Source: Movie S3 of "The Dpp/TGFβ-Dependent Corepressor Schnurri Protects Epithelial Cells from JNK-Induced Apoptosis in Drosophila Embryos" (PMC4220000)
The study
The authors examine how JNK and Dpp signalling act together in the Drosophila embryonic epidermis around dorsal closure, when the dorsal epidermis normally spreads over the amnioserosa towards the dorsal midline. Schnurri (shn) is a transcriptional repressor acting in the Dpp pathway.

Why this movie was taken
To follow the whole surface of living embryos over time by multiview light-sheet microscopy (MuVi-SPIM). Histone-RFP marks nuclei (shown in grey). The first half shows a control embryo labelled "Control (wt)", the second half a "shn mutant". Eight views of the same embryo, each rotated by 45°, are arranged as a rosette, starting with a dorsal view and passing through lateral, ventral and lateral views; the caption says anterior points to the centre. The views may appear one by one: the first frame shows only one. The printed clock runs from 00:00 in the first frame to 07:39 in the last; its units are not stated but are probably hours:minutes, and it probably restarts for the mutant. Scale bar 100 µm.

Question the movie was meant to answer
How do the epidermis and its nuclei change over time in each embryo, and do control and mutant differ, and where?

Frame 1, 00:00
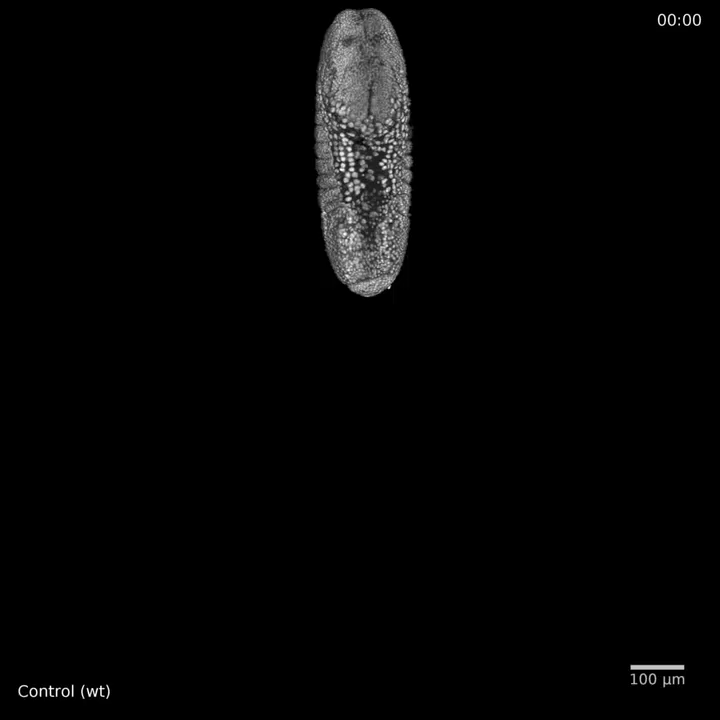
The embryo's dorsal surface is made of two joined epithelia: the epidermis, with many small nuclei, and the amnioserosa, a temporary sheet of large, flat cells over the yolk. Once the germ band has retracted, the epidermis normally advances from both flanks. Amnioserosa cells contract and leave the surface, an actomyosin cable forms in the leading-edge epidermal cells, and the two flanks zip together at the midline. In earlier work, JNK in the leading edge switches on dpp, and Dpp signals to neighbouring cells. Schnurri represses target genes downstream of Dpp, so the mutant tests what that repression contributes to closure and to keeping the epidermis healthy.

This control embryo has not begun closing, and is probably still retracting its germ band. Large, widely spaced Histone-RFP nuclei mark an exposed amnioserosa, with darker gaps where yolk probably lies beneath. Furrows along the flank show that the epidermis is already segmenting. With anterior toward the rosette's centre, the densely packed tissue with a midline groove at the outer end is most likely the germ-band tail, still curled over the posterior dorsal side, and the furrowed cap at the inner end is the head tip. Only the dorsal view is available so far, so the lateral and ventral epidermis cannot yet be assessed.

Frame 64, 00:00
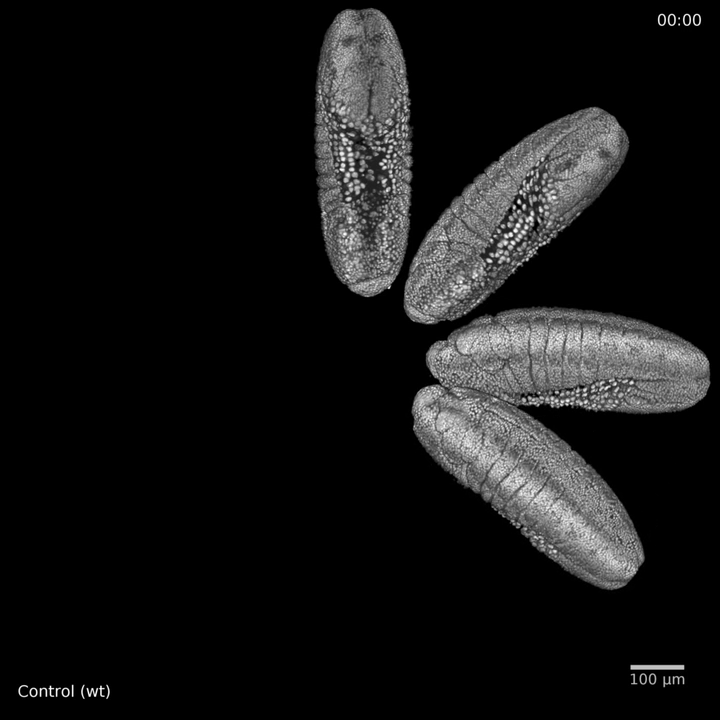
The embryo has not developed over this interval: the clock stays at 00:00 while the same control embryo is turned to show its flank and lower side. These views support the earlier reading that germ-band retraction is still under way. In the lateral view, the trunk epidermis runs to the posterior end and appears to fold back onto the dorsal side, with a cleft between the two limbs and the amnioserosa lying ahead of the tail.

The flank epidermis is a continuous sheet of small, closely packed Histone-RFP nuclei, a sharp contrast with the large, spaced nuclei of the amnioserosa. Regular furrows cross the flank from near the amnioserosa margin and fade toward the ventral side. They probably form as cells at segment boundaries constrict and sink inward. The lobes behind the head tip are probably the gnathal segments, which later take part in head involution.

No gap or obvious nuclear loss appears in the lateral or ventrolateral epidermis, giving an intact starting point for comparison with the *shn* mutant.

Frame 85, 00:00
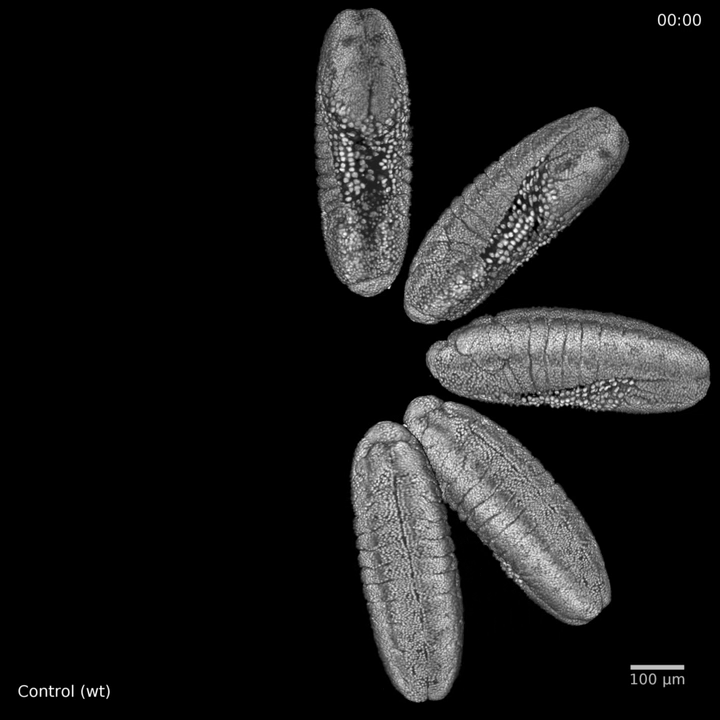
The control embryo is still at 00:00, so this is a turn onto the belly, not development. It shows the ventral ectoderm, which normally gives rise to both ventral epidermis and nerve cord. A groove runs along its midline, probably where the midline cells met after the mesoderm folded inward. The groove continues as a notch at the posterior end, so the midline groove on the dorsally curled tail is probably its continuation. This strengthens the reading that the germ band has not finished retracting.

Beside the midline, Histone-RFP nuclei look more unevenly spaced than on the flank. Earlier departure of neuroblasts into the interior could explain this, though recent divisions or surface relief could too. Segmental furrows are deep laterally and fade before the midline, as the flank views suggested. Paired gnathal lobes lie behind the head tip. The ventral ectoderm is continuous and roughly symmetrical, with no obvious lesion, extending the control baseline.

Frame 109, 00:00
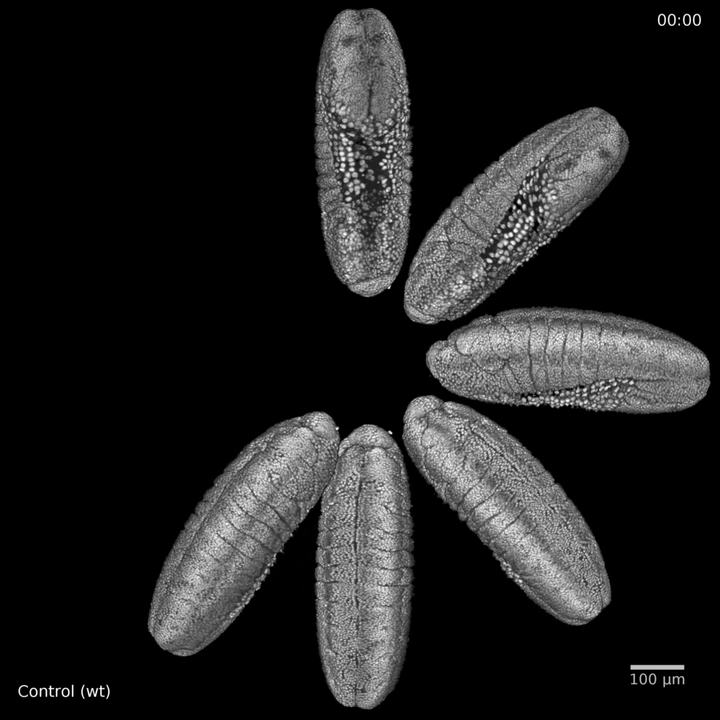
The control embryo has not developed: the clock is still at 00:00, and it has only been turned onto its second ventrolateral flank. The epidermis here mirrors the opposite flank, with a continuous sheet of small, closely packed Histone-RFP nuclei, segmental furrows that fade toward the ventral midline, and no obvious gap. The clearest furrows cross the middle of the trunk, as on the other side. Larger, protruding nuclei along the dorsal edge of the trunk are probably amnioserosa cells seen in profile.

Matching flanks are expected, because the same patterning sets segment boundaries on both sides of the midline. This matters for closure: in earlier work, leading-edge cells used filopodia to find partners from the same segment on the opposite flank, so the segments joined in register. It also means that damage confined to one side of the *shn* mutant would not simply reflect normal left-right variation at this stage.

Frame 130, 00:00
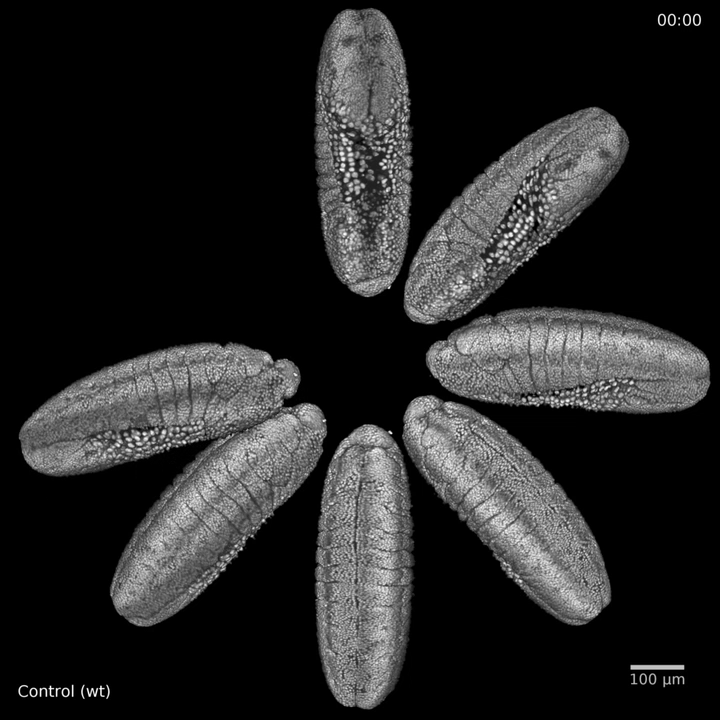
The control embryo is still at 00:00 and has only been turned from its second ventrolateral flank to the full lateral side, so no development has occurred. This view confirms that the protruding nuclei along the dorsal edge belong to the amnioserosa: they form a patch of large Histone-RFP nuclei against the small, dense nuclei of the flank epidermis. The patch tapers backward into the cleft between the trunk and the tail folded over it, matching the opposite side and again supporting unfinished germ-band retraction. In earlier work, amnioserosa cells held onto the tail and helped its retraction, so this contact may be mechanically important.

The trunk epidermis meets the amnioserosa along a continuous border. Its outermost cells will probably become the leading edge, where JNK normally induces *dpp*. Segmental furrows approach this border in mid-trunk but are weaker toward the posterior bend. Both flanks therefore start intact and closely matched.

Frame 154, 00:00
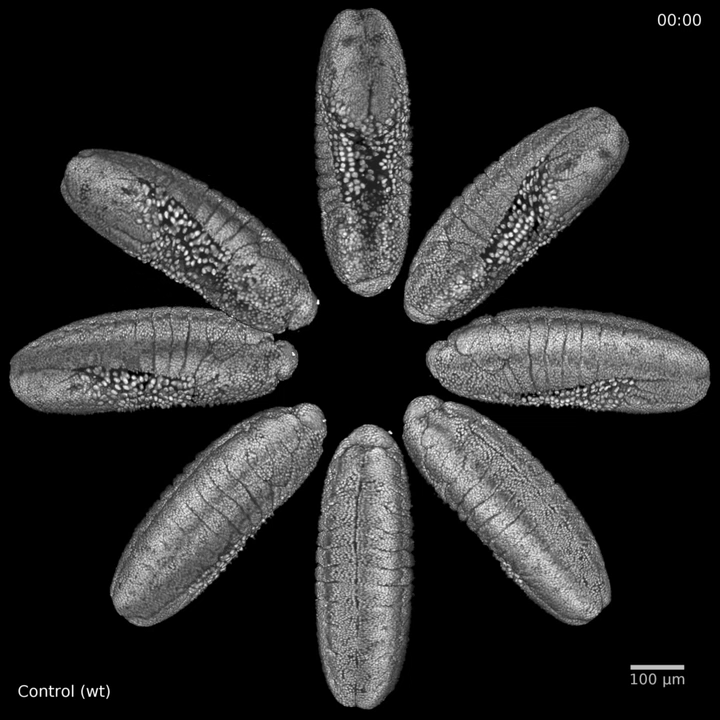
The control embryo is still at 00:00. This last turn, onto the second dorsolateral side, completes the survey of its surface without any development. The amnioserosa now shows more of its face: large, spaced Histone-RFP nuclei fill the area between the flank epidermis and the forward end of the tail, and a wedge of them runs back into the cleft, as on the opposite side. Toward the head, the nuclei become smaller and patchier, so the anterior border of the amnioserosa is harder to place.

The contrast in nuclei probably reflects cell-cycle history. In earlier work, amnioserosa cells stopped dividing early and flattened, while epidermal cells kept dividing and became smaller and more crowded. The epidermis therefore has to cover this area later mainly by changing cell shape.

The control starts with an intact, nearly symmetrical epidermis all around, and any later loss can be judged against that.

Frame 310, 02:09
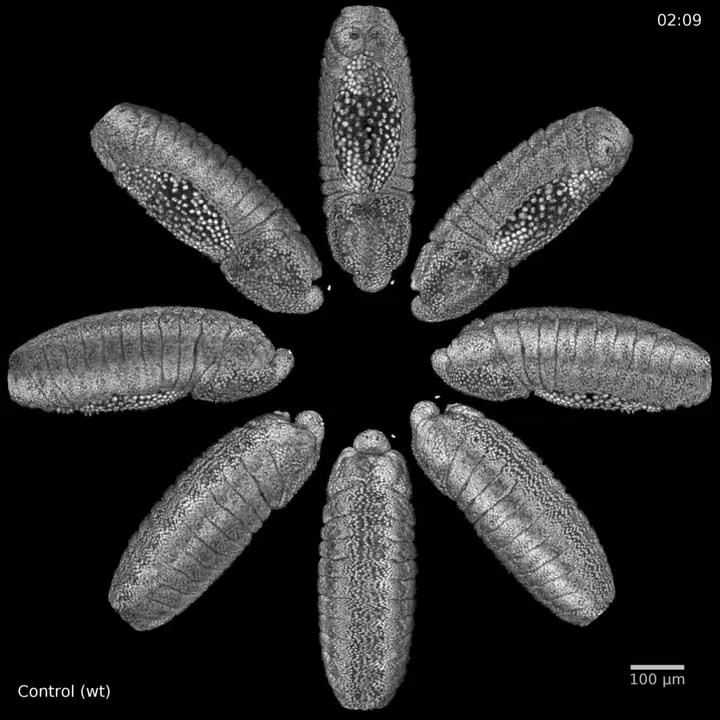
The control embryo finishes retracting its germ band and moves into early dorsal closure, confirming the earlier stage reading. The tail withdraws quickly from the dorsal side, reaching the posterior end by about 00:51, and uncovers one oval amnioserosa framed by epidermis. Change is slower afterward: the exposed amnioserosa shortens at both ends and its edges become smoother. Its Histone-RFP nuclei are more crowded near the ends, perhaps because cells there are contracting or being drawn together. The smooth border fits a tensioned leading-edge actomyosin cable, though actin and JNK/Dpp activity are not visible here. The flanks have not met across the middle.

Segmental furrows now run along the whole flank. Paired rings at the posterior end are probably forming spiracles. Gnathal lobes shift forward while a deep fold separates head from trunk, consistent with early head involution. Ventrally, the midline groove gives way to a broad band of larger, spaced nuclei, probably epidermal cells spreading after neuroblasts left. The epidermis remains continuous.

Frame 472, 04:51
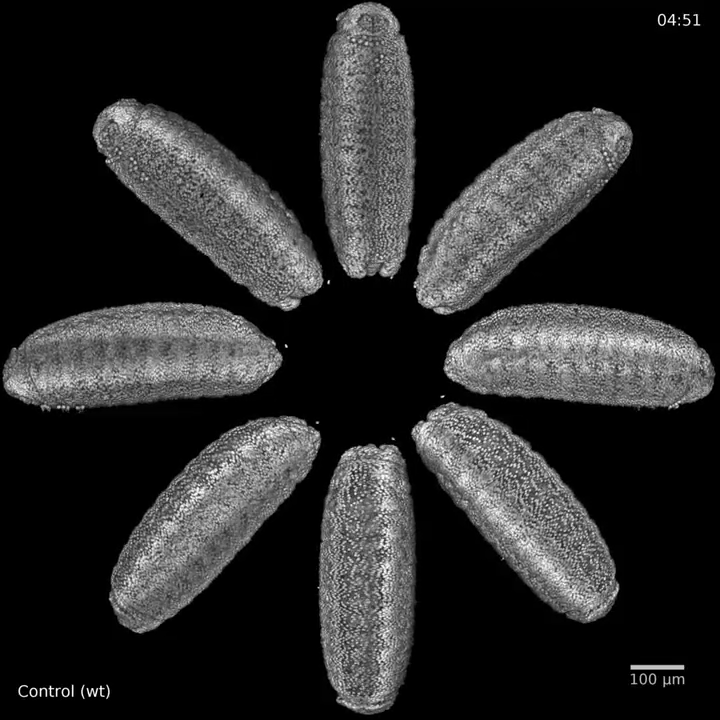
The control embryo completes dorsal closure and takes its head inside. The amnioserosa shortens from both ends and narrows: its exposed patch is about 130 µm wide at 02:09, still an oval about 60 µm wide at 03:03, and a slit only by about 03:25. Scattered traces remain at the midline until about 03:40, and the epidermis is continuous by 03:57. This fits zipping from both ends together with amnioserosa contraction and internalisation, although Histone-RFP cannot show the cable or filopodia. A shallow midline groove persists, probably along the seam.

Head involution overlaps closure and finishes later. The dorsal fold behind the head advances as the slit closes, and trunk epidermis then covers the shrinking head tip, which is largely internal by 04:51. The two movements are probably coupled through the shared epidermal sheet.

Deep segmental furrows flatten by about 03:57, leaving repeated patterns of nuclear density along the flanks. A few large nuclei stay dorsally in a crease near the posterior end. They run on from the posterior tip of the shrinking amnioserosa patch, so they are probably amnioserosa cells left behind at the last-sealed end. The epidermis stays intact on all sides, setting the closed state against which *shn* should be judged.

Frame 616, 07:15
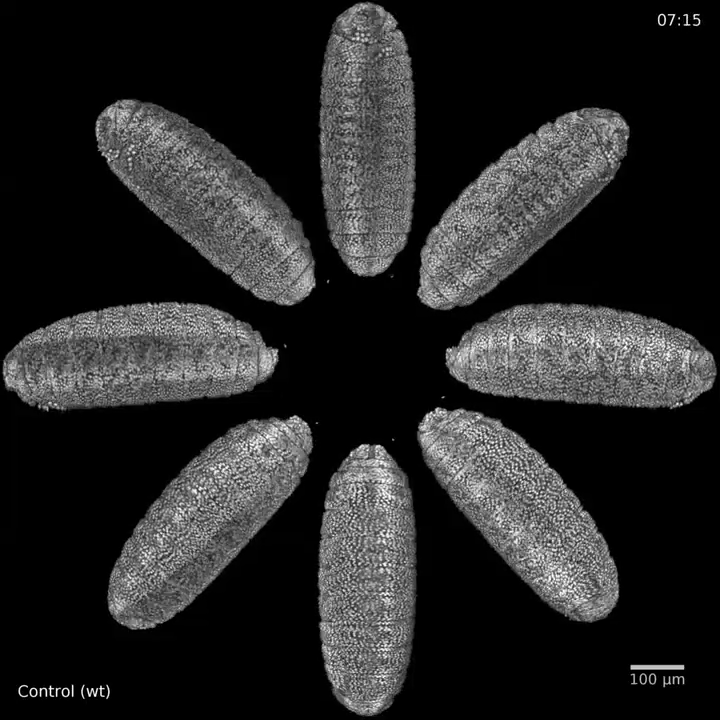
With closure complete, the control epidermis is remodelling its segments and refining the head. Narrow circumferential grooves form first just behind the head, one clear dorsally by 06:03 after ventral hints by 05:39, and then appear progressively farther back until they ring much of the trunk by 07:15. They are finer than the broad furrows that flattened after closure and cross the dorsal midline unbroken, so the two flanks now act as one sheet in register. They probably mark segment borders, where muscles normally attach to epidermal tendon cells; muscle pull could deepen them, but muscle is not labelled.

The paired dorsal lobes at the front merge into a rounded cap and the anterior end tapers, so head involution was still being completed after 04:51. The dorsal seam groove fades, and ventral nuclei become more evenly spaced.

Until 06:36 this change is smooth. From 06:39 the surface also jumps between time points: the dorsal and ventral trunk shift sideways by up to about 13 µm in opposite directions, then back. Wild-type embryos begin disorganised, muscle-driven movements at about 14–16 hours after laying (PMC11175612), roughly this age, so early motility is possible. The flanks hardly move, however, which a simple roll would not do, so poor alignment of the separate views could contribute.

The large nuclei persist in the posterior crease, consistent with retained amnioserosa cells. The epidermis shows no gap, completing a healthy reference for *shn*.

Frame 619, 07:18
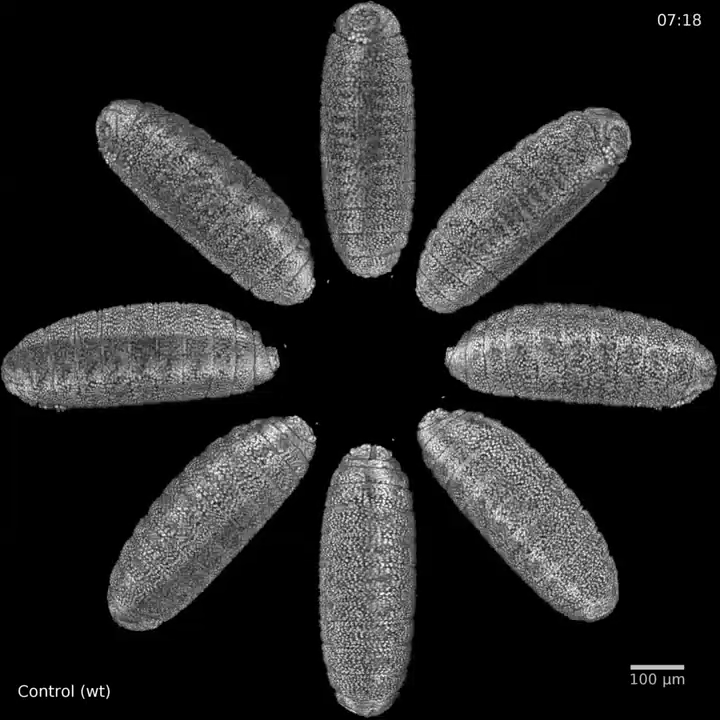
The control embryo makes no new developmental step in these three clock minutes, but its surface jumps again. The dorsal trunk shifts sideways by about 13 µm and the ventral trunk by a similar amount the other way, while the dorsal side just behind the head moves much less. The front-most groove therefore tilts and steps at one side, as if the body had twisted against the head. This is one of a series of reversible jumps since 06:39, not the first.

Early muscle activity is a possible cause, since disorganised movements begin at about this age in other embryos (PMC11175612). But the trunk does not shorten or lengthen measurably, the flanks stay almost in place, and muscle is not labelled. Movement between recording of the separate views, or their imperfect alignment, could therefore produce much of the jump, and it cannot be called a twitch with confidence.

The large posterior nuclei shift slightly within their crease, as loosely held remnants of the amnioserosa might. The epidermis opens nowhere, including along the dorsal seam, so it remains intact as the reference for *shn*.

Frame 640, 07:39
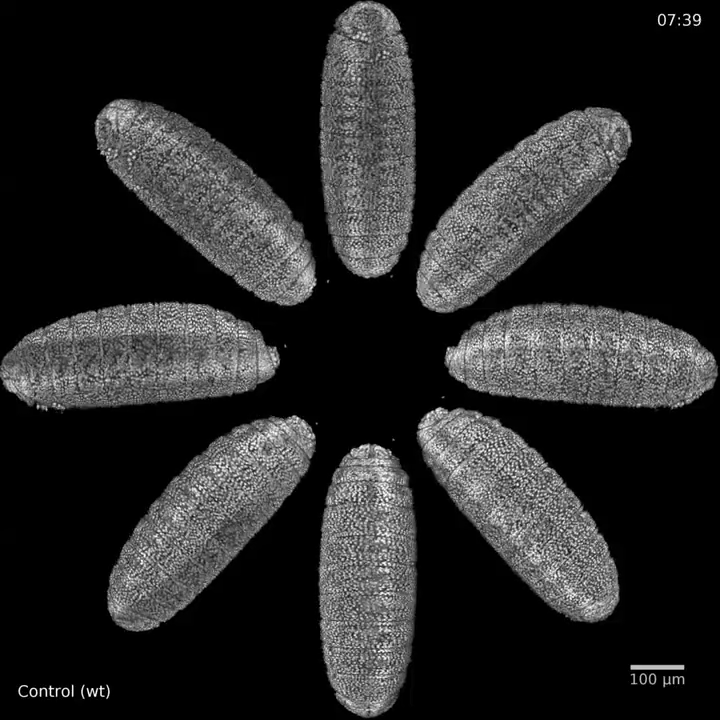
The control embryo is in its last phase here: its segment borders sharpen a little more, and its surface continues to jump slightly. Thin grooves become easier to follow on both flanks and reach farther into the middle and posterior trunk, continuing the front-to-back spread seen earlier, while overall body shape stays the same.

At 07:36 the nuclei on one ventrolateral flank look briefly displaced and smeared, and they are orderly again by 07:39, when the dorsal and ventral trunk have shifted sideways by about 4–6 µm in opposite directions. Such quick recovery argues against growth or damage. It fits movement while the views were being recorded, perhaps from early muscle contraction, but muscle is unlabelled and misaligned views could give a similar picture.

The large posterior nuclei stay clustered in their crease with small rearrangements, still consistent with leftover amnioserosa cells. The sheet itself shows no opening or nuclear loss, even along the dorsal seam. The control therefore ends closed, evenly segmented and intact, the standard against which *shn* will be compared.

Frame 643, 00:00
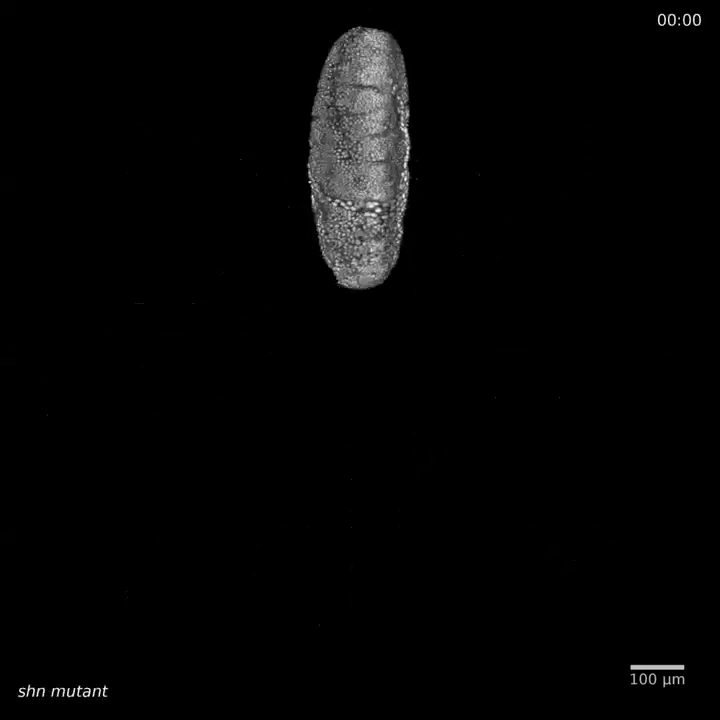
The film has moved to a different embryo and its clock has restarted, so the contrast with the closed control is not a reversal. This *shn* mutant has its germ band still extended: the tail is folded far forward over the back, ending well past mid-body. The amnioserosa is largely hidden, with large, bright Histone-RFP nuclei bordering the tail's front edge and one flank, probably amnioserosa cells squeezed between the tail and neighbouring tissue.

Segmentation has begun without full Schnurri function, since regular furrows cross the folded band. They are clearer on one side of a strip of looser nuclei, probably the ventral midline region; a slight roll of the embryo could explain this asymmetry. Head nuclei are also large and unevenly spaced, but whether that reflects division, cell loss or stage is unclear.

The tail lies farther forward than in the control at 00:00. The mutant may be younger, or retraction may be delayed. Closure has not begun, so no closure defect can be judged yet.

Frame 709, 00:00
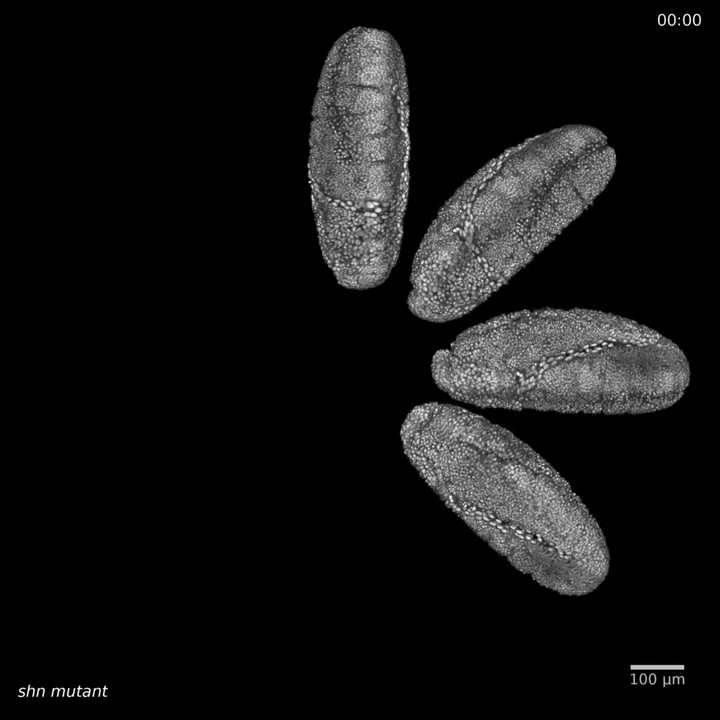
The *shn* mutant has not developed: the clock stays at 00:00 while the embryo is turned from its back to its flank and lower side. These views confirm a fully extended germ band. The trunk ectoderm runs to the posterior end and folds forward, and the amnioserosa is squeezed into a chain of large Histone-RFP nuclei between the two limbs, joining a second row along the tail's front edge. In earlier work, early Dpp signalling specified the amnioserosa, so that step has evidently happened here.

A groove along the folded tail runs into a posterior notch, supporting the earlier midline reading. The notch behind the head tip is probably the mouth invagination.

The trunk flank is smoother than the control's was, with furrows clearer on the folded tail. This favours a younger embryo, though slowed segmentation remains possible. The flank epidermis is continuous, without obvious nuclear loss, so any later defect would arise from an initially intact sheet on this side.

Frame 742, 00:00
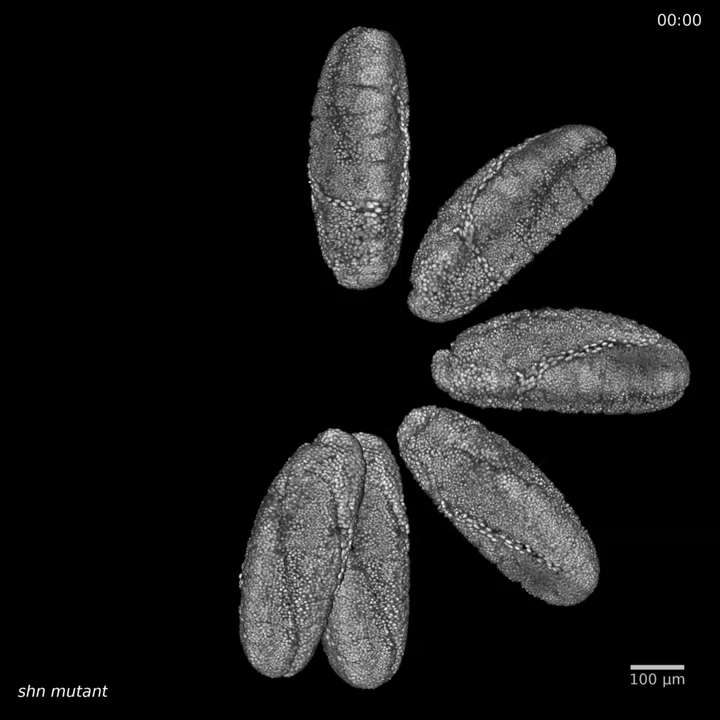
The *shn* mutant is still at 00:00 and has only been turned onto its belly and partway toward the next flank, so no development has occurred. The ventral ectoderm is continuous, with no large gap. A long groove runs lengthwise from behind the head, probably along the ventral midline, and looser, more uneven Histone-RFP nuclei line its posterior part. As in the control, neuroblasts that have already moved inward could explain this spacing, but recent divisions could too. If so, early ventral patterning and neurogenesis probably proceeded without full Schnurri function, as expected for tissue far from the dorsal source of Dpp.

In the ventral view this groove lies off-centre, on the side opposite in the body to the displaced midline strip of the folded tail. A rolled embryo would produce both, so the earlier dorsal asymmetry is probably not a mutant defect. Ventral segmental furrows are faint, which again fits a younger embryo, though slower segmentation cannot be excluded.

